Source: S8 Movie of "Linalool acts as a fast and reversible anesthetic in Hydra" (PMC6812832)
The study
The authors place living Hydra polyps, small freshwater animals with a body column and a ring of tentacles, in linalool, a plant alcohol, and test what it does to movement, behavior, health, regeneration, tissue surgery and live imaging. Controls are kept in plain Hydra medium (HM).

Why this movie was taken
It is part of the tests of calcium imaging in linalool. The polyp is from the epithelial GCaMP line, which expresses the calcium sensor GCaMP6s in endoderm cells (shown in grey, brighter when calcium rises). According to the methods, a single polyp is pinched with forceps and recorded in HM, then moved to 1 mM linalool for 10 min and pinched and recorded again. The movie opens with a title card, "Pinch response in HM"; the linalool recording presumably follows it. Recorded on a fluorescence stereo microscope at 5 frames per second, played at 10; a clock in seconds is printed, and may restart between parts. Scale bar 1 mm.

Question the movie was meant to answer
How do calcium signal and body shape respond to a pinch, and where, in each of the two solutions?

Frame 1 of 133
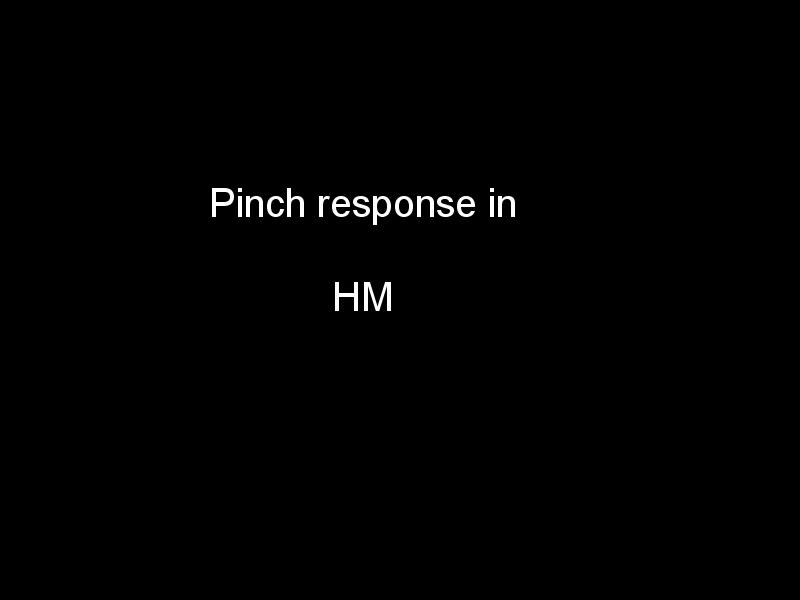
A Hydra polyp is essentially a two-layered tube of epithelial muscle, with a mouth and tentacles at one end and an adhesive foot at the other. From other work, ectodermal cells carry contractile fibres running lengthwise that shorten the body, while endodermal cells carry circular fibres that narrow it. Gap junctions couple cells within the epithelium, and nerve nets help trigger and coordinate their activity. Calcium links excitation to contraction, and during whole-body contractions both layers have been reported to become active together, the lengthwise pull winning.

In this line GCaMP6s reports calcium in the endoderm only, so ectodermal activity must be inferred from the change in body shape. The pinch is a strong local mechanical stimulus, and it separates two questions: do the squeezed cells raise calcium themselves, and does excitation spread from them to shorten the whole animal? Comparing HM with linalool should show which step the drug affects, whether sensing, nervous or epithelial conduction, or contraction itself, although this reporter alone may not tell these apart.

The movie has so far shown only the card announcing the pinch in HM, the undrugged control. No polyp is visible yet, so its resting calcium and posture are still unknown.

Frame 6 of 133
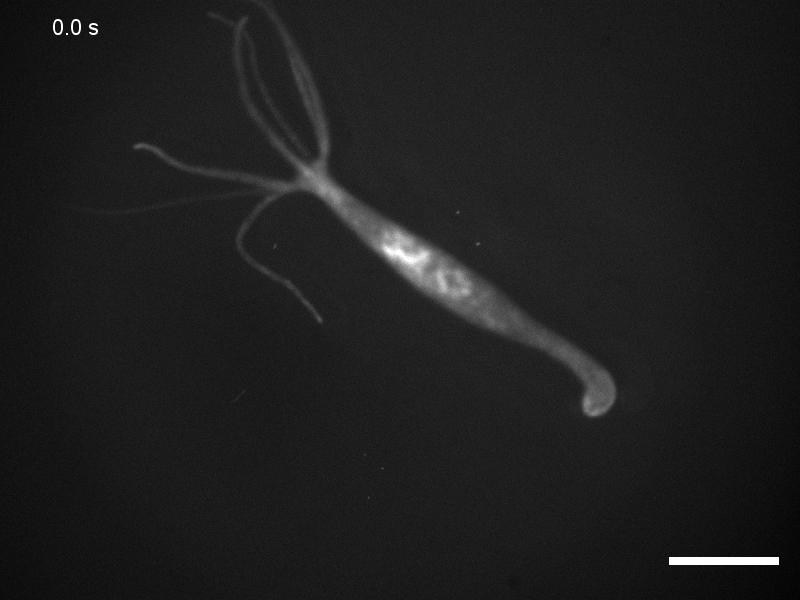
The polyp is at rest and stretched out in HM at the clock's zero, before any visible pinch. Its body column is long and slender, about 3.4 mm from tentacle bases to foot, with at least five thin, extended tentacles and a curved foot end. The lengthwise ectodermal fibres must therefore be largely relaxed, which gives the animal plenty of length to lose if the pinch triggers contraction.

Endodermal GCaMP6s gives a modest signal along the column and a weaker one in the tentacles, where the tissue is thinner. This is the baseline, and one frame cannot separate calcium level from sensor amount and tissue thickness. Brighter wavy and ring-shaped patches lie in the upper to middle column. They could be folded endoderm, cells with more sensor or calcium, or fluorescent gut contents. Patches that stay constant through the pinch would argue against a calcium event, whereas rapid brightening of the surrounding endoderm would support one.

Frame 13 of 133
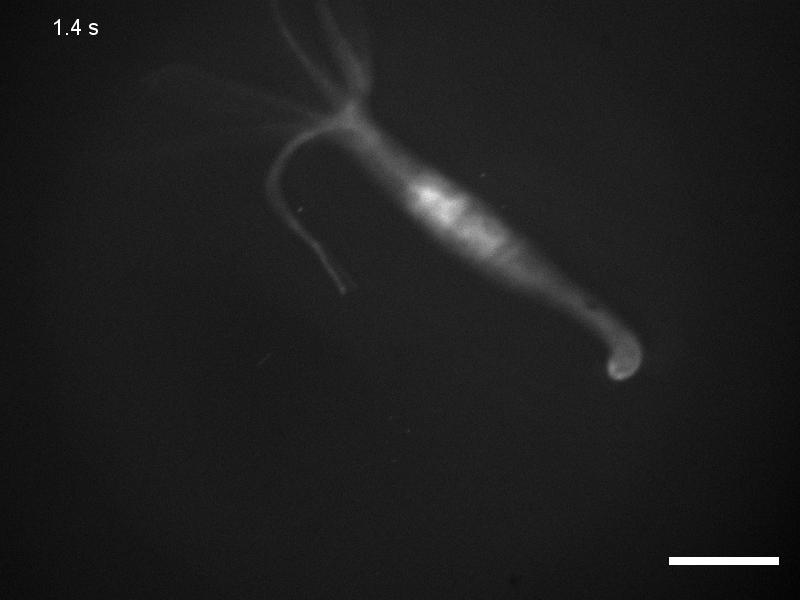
The polyp stays at rest until about 1.2 s, then is suddenly displaced by 1.4 s without contracting. Particles in the medium shift in the same direction as the foot and by the same distance, so most of this movement is the dish being jogged, not the animal moving itself. The head swings about 0.2–0.3 mm further than the foot, and the head and tentacles blur. The slack, relaxed body is probably being pushed or lifted as the forceps arrive. A small dark notch beside the lower column could be a forceps tip, but I cannot confirm contact.

The column keeps its length of roughly 3.4 mm, so the lengthwise ectodermal fibres have not yet shortened it. Its apparent widening is mostly defocus. Endodermal GCaMP6s shows no spreading rise, but the mid-column patches slowly brighten, by about 8% in the first second, while the animal is nearly still and in focus. The column near the head and the lower column do not change, and the foot barely does. The patches keep their shape, so this could be slow, local endodermal activity, with gut contents still possible. It is much too slow and local to be the excitation behind a whole-body contraction.

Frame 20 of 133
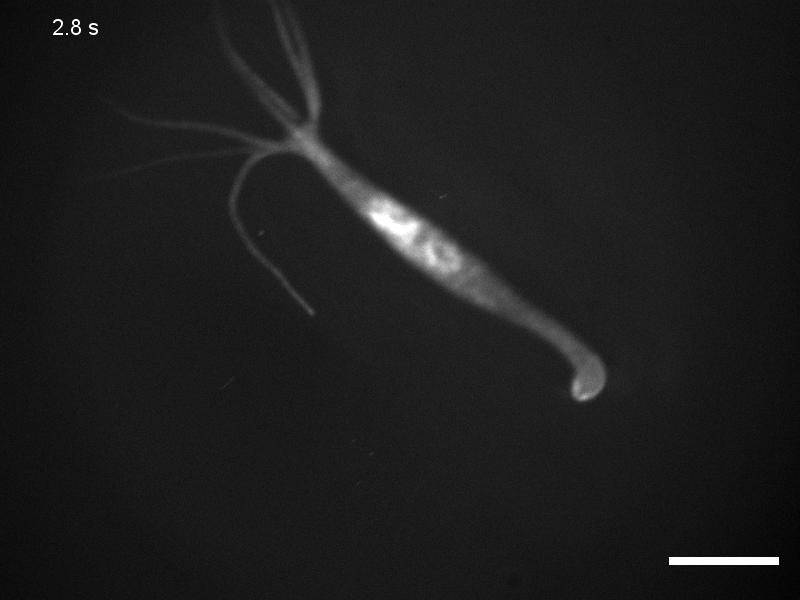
The polyp stays relaxed and has not answered the disturbance with a contraction. Over a second after the first jolt, its column is still about 3.4–3.5 mm long and its tentacles remain extended, so neither the lengthwise ectodermal fibres nor the tentacle muscle has shortened appreciably. The animal and nearby particles shift together by nearly the same amount, again pointing to movement of the dish, with another jolt at 2.4 s.

Endodermal GCaMP6s goes on rising slowly in the mid-column patches. Between equally sharp moments they are now about 20% brighter than at the start, while the lower column, the foot and the column near the head are no brighter, so refocusing alone does not explain it. The same paired, ring-like pattern returns after each blur, so a fixed arrangement of folds or active cells is brightening in place, without spreading as a wave. This could be spontaneous local endodermal activity, or fluorescence from gut contents moving into better view. The rise began before the jolts, so they did not start it.

The column narrows back as it sharpens, and the dark notch beside the lower column fades, leaving no visible indentation or local calcium rise there. Probably these jolts are only preparation, too mild to trigger a whole-body contraction.

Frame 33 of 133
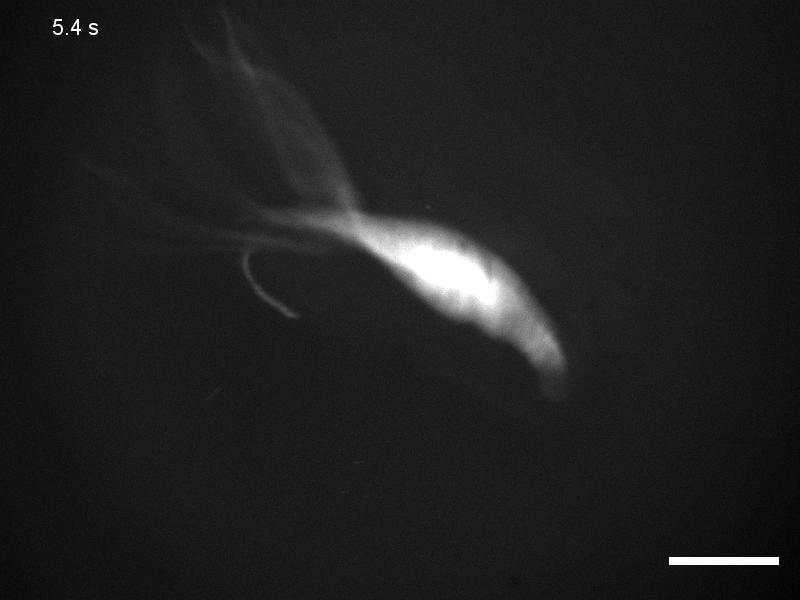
The polyp now responds to the mechanical stimulus with a body-wide calcium rise and contraction. A dark arm crosses the lower column from about 3.8 s, and by 4.2 s the lower column and foot are bent, partly hidden and out of focus, yet the animal does not contract. By 5.0 s the lower column narrows abruptly, probably where the forceps now grip it, though their tips are not clearly resolved. Mere contact was thus probably too weak, and the squeeze is the effective stimulus.

The slow brightening of the mid-column patches continues to about 4.8 s, then gives way to a much faster event. Endodermal GCaMP6s rises steeply between 5.0 and 5.2 s in the mid-column, just headward of the grip, and covers most of the column by 5.4 s, overwhelming the patchy pattern. Tissue bunching and saturation exaggerate this, but brightening of previously dim lower column supports a true calcium rise. Its origin is unclear because the grip site is obscured and the mid-column was already brightest. In other work the endoderm also answers a local press as a whole, starting within about 0.2 s [PMC8324302].

By 5.4 s the head has been drawn footward, and the column is roughly 2.5 mm long and visibly wider, although tilt may add to the shortening. Ectodermal lengthwise fibres are therefore probably winning over the active endoderm. The spread beyond the manipulated region fits conducted excitation, nervous, epithelial or both. The tentacles are swept and blurred, but not clearly contracted.

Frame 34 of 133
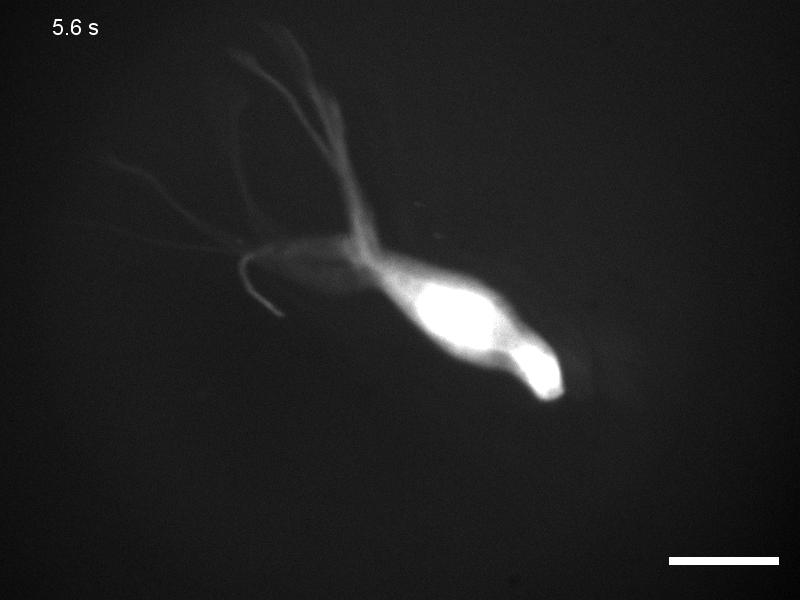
The polyp keeps contracting, and the calcium rise now includes the foot end. Within 0.2 s the distance from tentacle bases to foot falls from about 2.5 to 2.1 mm. The head is drawn footward while the foot barely moves, as expected if lengthwise ectodermal fibres are pulling against an anchored or held foot.

Endodermal GCaMP6s saturates across a broader part of the mid-column and in the foot region, which was dim at 5.4 s. Sharper focus and withdrawal of whatever hid the foot may exaggerate its apparent delay, so I would not read a wave direction from it. Between these two bright regions lies a dimmer, narrowed waist, perhaps the pinched tissue, although bending or naturally uneven sensor could also produce it.

The tentacles remain thin, dim and about 2 mm long, so the strong response is so far confined to the column. Excitation may reach them weakly or later, but their thin endoderm also makes a small rise hard to detect.

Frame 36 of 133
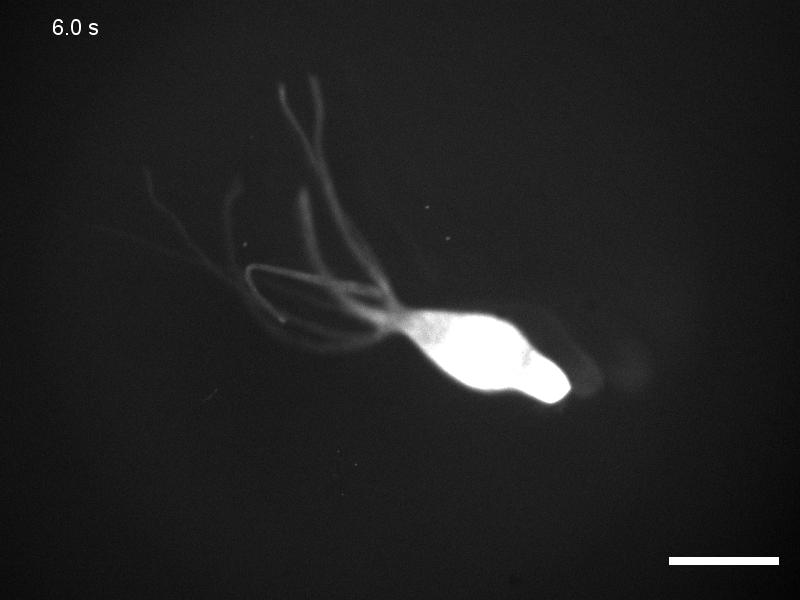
The polyp goes on shortening as high endodermal calcium spreads to almost the whole column. The distance from tentacle bases to foot falls from about 2.1 to 1.9 and then 1.7 mm, half the resting length. The foot moves little beyond a small shift shared with nearby particles, so the head is being drawn toward it, presumably by the ectodermal lengthwise fibres.

Endodermal GCaMP6s now saturates from mid-column to foot, including most of the waist that was dim at 5.6 s. That waist was therefore not a lasting break in excitation; the thin dim line left there is probably a crease. Just below the tentacles the column brightens but stays below saturation, through weaker activity, less sensor or less bunched tissue. Sharper focus and packing exaggerate the increase, and saturation hides the peak.

The tentacles are still long and dim. Their bases follow the head while several tips lag, which suggests passive trailing rather than tentacle contraction.

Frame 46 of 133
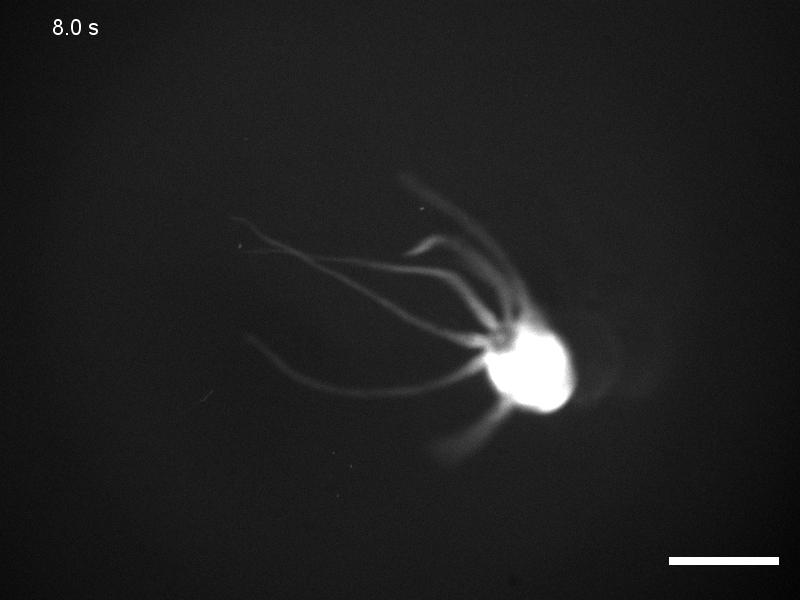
The polyp completes most of its contraction, pulling its column into a compact ball while endodermal calcium stays high. The distance from tentacle bases to foot falls from about 1.7 to 1.3 mm by 6.6 s, then more slowly to 1.2 mm by 7.0 s. The later drop to about 0.9 mm partly reflects the head turning toward the viewer, which exposes the mouth region inside the tentacle ring. The ball hardly widens, which also suggests foreshortening, though gut fluid could have been expelled.

Endodermal GCaMP6s saturates just below the tentacles by about 6.5 s, so that region was not excluded from the response; tissue packing contributes. The saturated area is steady to about 7.2 s, then shrinks by roughly 40% by 8.0 s. The visible body shrinks too as the head turns, but by less, so calcium may be starting to fall, or dimmer tissue is coming into view.

The mouth region stays dimmer than the column. The tentacles splay as the head turns, and the longest still spans over 2 mm, so the contraction remains mainly a column response. The brighter tentacle bases may only be catching glow from the body.

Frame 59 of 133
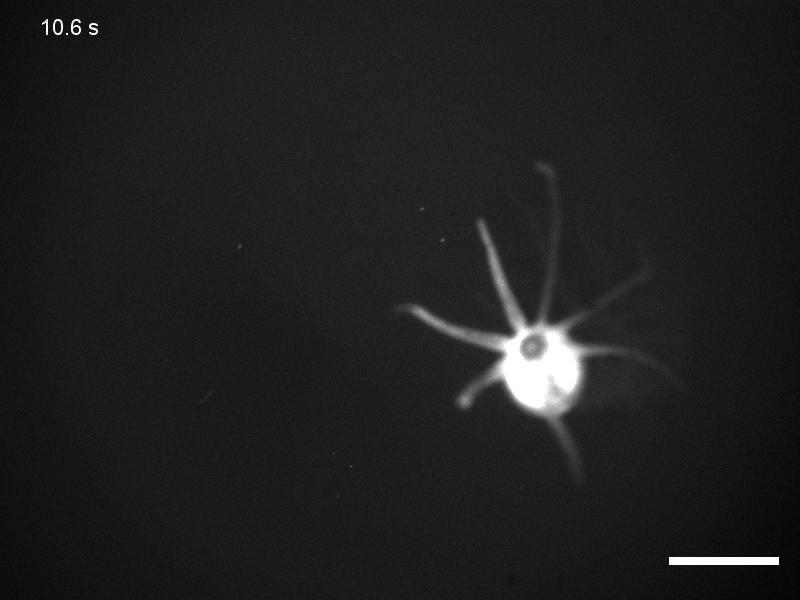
The polyp now produces what looks like a second, weaker calcium pulse, and this time its tentacles contract with it. After 8.0 s the column's GCaMP6s slowly declines while the ball hardly moves: the saturated area shrinks by about 30% by 9.2 s. It then rebounds by about 20% within 0.4 s, peaks at about 9.6–9.8 s together with a slight swelling of the ball's bright outline, and starts to fall again by 10.6 s. Some rotation may contribute, but the sharp reversal in a nearly still ball supports renewed excitation. Hydra is known to contract in single pulses or in bursts of them [PMC8324302], so this may be a further pulse of the same response or a spontaneous one.

Two long tentacles shorten abruptly between 9.4 and 9.8 s, from over 2 mm to about 1.3 mm, and reach about 1 mm. A neighbour follows between 9.8 and 10.2 s, from roughly 1.8 to 0.9 mm, and is a blunt stub by 10.6 s, though tilt may exaggerate this. Nearby particles stay still, so this is not the dish or water being moved.

These tentacles also thicken and brighten. Endodermal calcium may be rising there, but packing the same sensor into shorter tissue would look similar. Others remain thin and longer. The tentacles therefore seem to share the drive of the second pulse, but each responds with its own delay and strength.

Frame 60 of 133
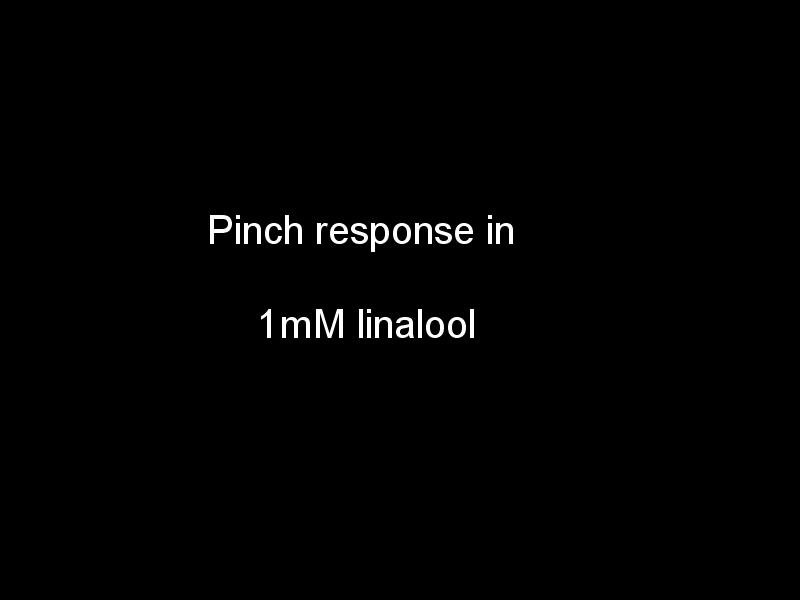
The undrugged polyp leaves the record still contracted at 10.6 s, its column balled up and its endodermal calcium still high, though a good part of the body has dropped below saturation. Calcium has therefore begun to fall from its peak, but re-extension and a full return to baseline are not shown. The HM control establishes that a pinch can excite the whole column and shorten it within about two seconds, with some tentacles following later, alongside a second column pulse.

The card now announces the pinch in 1 mM linalool, given after 10 min in the drug according to the methods. No drugged animal is visible yet. If linalool blocks sensing at the pinch, calcium should stay low everywhere. If it blocks conduction, a rise should stay near the forceps. If it acts mainly on contraction, calcium could spread while the body stays long. Being the same polyp, it is its own control, but linalool always comes second, so fatigue or injury from the first pinch could also weaken the response.

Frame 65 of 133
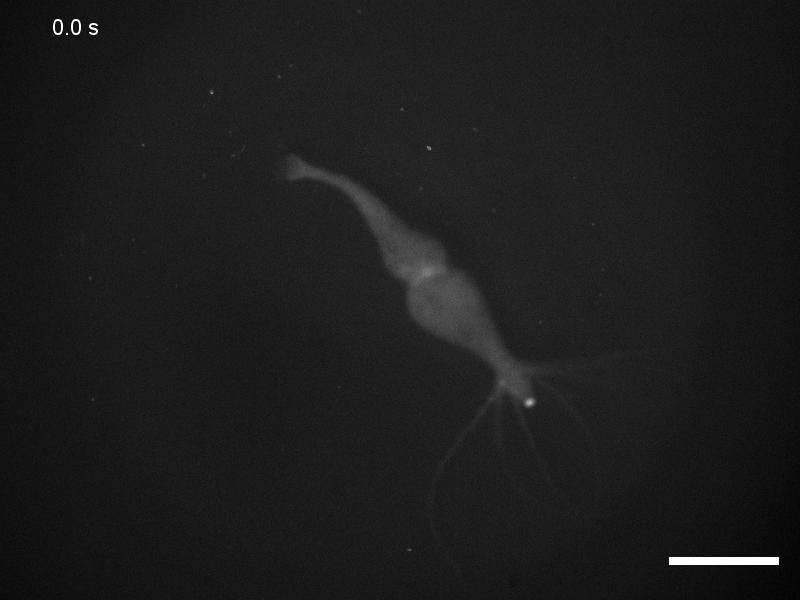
The polyp has relaxed and re-extended since its HM contraction, so calcium overload or irreversible contraction did not follow the first pinch. At the linalool clock's zero, its column measures about 2.8 mm from tentacle bases to foot, somewhat shorter than the original 3.4 mm, and its tentacles are thin and long, some near 2 mm. The lengthwise fibres are thus mostly slack, leaving ample length for a second contraction.

Endodermal GCaMP6s is low and fairly even. The wavy patches that slowly brightened in HM are gone. They were therefore changeable, as expected of local endodermal activity, gut contents or passing folds, and linalool may have quieted any such activity. Absolute brightness may not be comparable between recordings.

Two spots stand out. A narrow, brighter waist divides the mid-column into two swollen parts. This could be a local circular contraction with raised calcium, a tissue fold, or a trace of the first pinch. The small bright point at the mouth tip may be locally active cells or fluorescent material. Both precede any visible new pinch, so neither should be counted as a response to it.

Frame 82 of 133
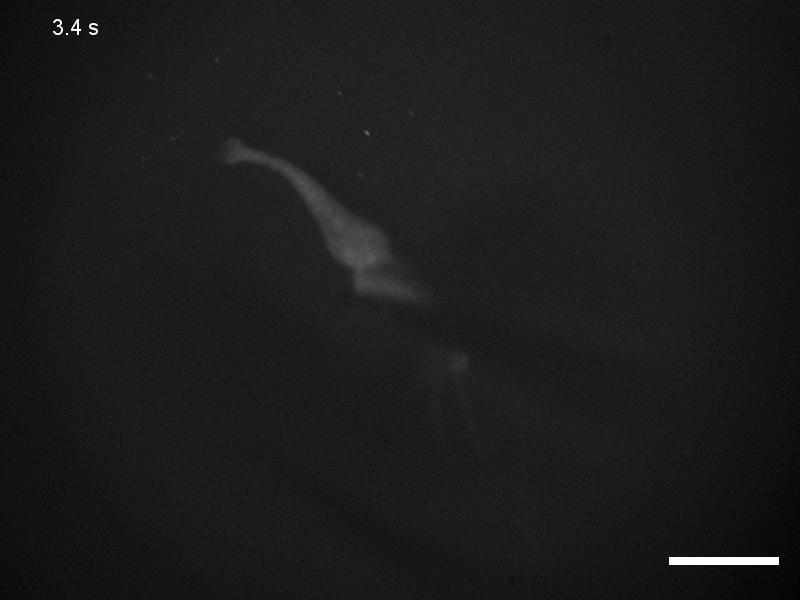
The polyp stays relaxed, with low endodermal calcium, as the forceps apparently reach its upper column. By 2.8 s a dark band crosses the body between the swollen region and the head, and by 3.4 s it hides much of that stretch. The swelling now ends in a slanted wedge, which may be squeezed tissue or simply what the tool leaves uncovered, so the pinch itself is not yet certain.

The foot and particles shift together, so the dish was moved. The distance from foot to waist stays near 1.6 mm, and the head has not been drawn footward, so the lengthwise fibres have not shortened the column. GCaMP6s does not rise in the exposed lower column; cells under the forceps cannot be judged. The narrow waist persists, so it is not a brief contraction. The mouth spot smears into a hook as the head is jostled.

It is too early to credit linalool: HM handling also began quietly, and that grip was probably lower on the body.

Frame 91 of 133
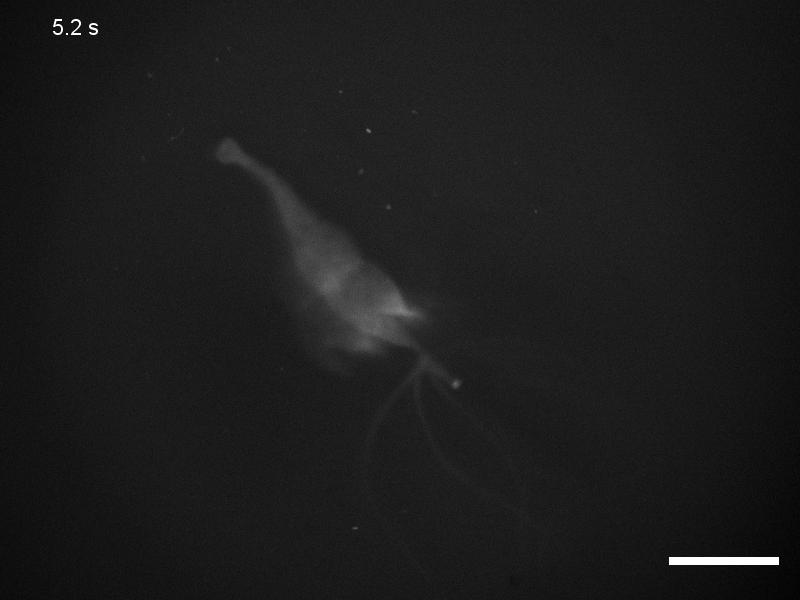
The drugged polyp takes what may be a first squeeze without contracting. At 3.6 s only a thin, bent strand of the upper column shows beside the forceps, and by 4.0 s most of its width is back. The strand's free edge hardly moves as the rest reappears on the tool side. The tissue may therefore have been squeezed and recoiled passively, or simply been covered and uncovered by the tool. The forceps return from 4.6 s and seem to press the upper column again by 5.2 s.

The column still measures about 2.6–2.8 mm from foot to tentacle bases, the foot-to-waist distance stays near 1.6 mm, and the tentacles remain long. Endodermal GCaMP6s shows no column-wide surge, whereas in HM most of the column lit up and shortened within about half a second of the suspected grip. Nor does the tissue touched first brighten in the following second, so that contact was either too weak or did not raise calcium. Bright streaks at the second grip could be a local calcium rise, bunched tissue or light reflected by the metal. The earlier wedge was probably partly such a reflection, since its remnant moves off with the tool.

Linalool has therefore probably blocked excitation or its spread, though grip site and force differ.

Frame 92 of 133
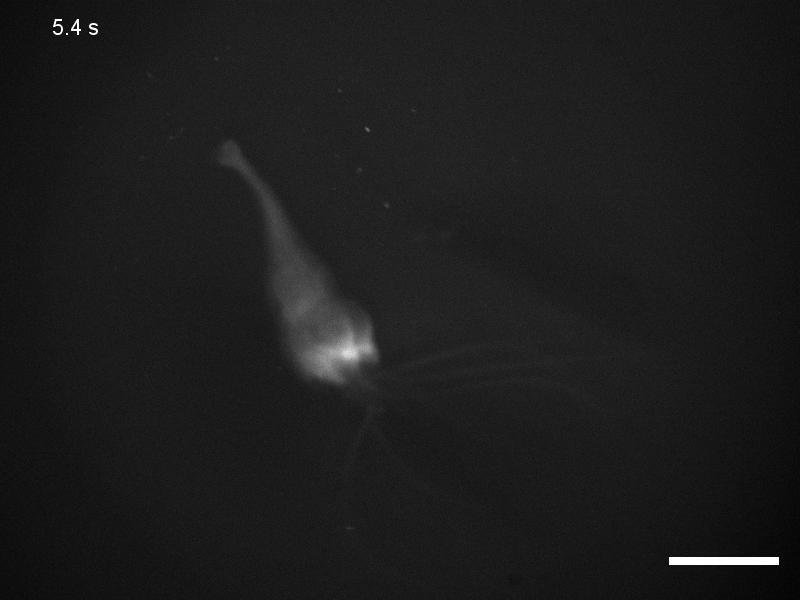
The drugged polyp's upper column is probably being squeezed and dragged sideways, with only a local increase in signal so far. The body swings about its nearly stationary foot, but the foot-to-waist distance holds near 1.5–1.6 mm and the foot-to-tentacle-base distance near 2.6–2.7 mm. This is therefore passive bending rather than shortening by the lengthwise fibres. Several tentacles are swept sideways but still span about 2 mm, so they have not contracted either.

Endodermal GCaMP6s now has a bright, creased band across the upper column, about 2.1 mm from the foot, as far as the streak seen 0.2 s earlier. The lower column and foot stay dim. The squeezed cells may be raising calcium without passing excitation on, which would leave local sensing intact but block its spread. Folded tissue or light reflected by the forceps could look the same, and 0.2 s is too short to exclude a delayed spread. Whether the band persists after release should help separate these.

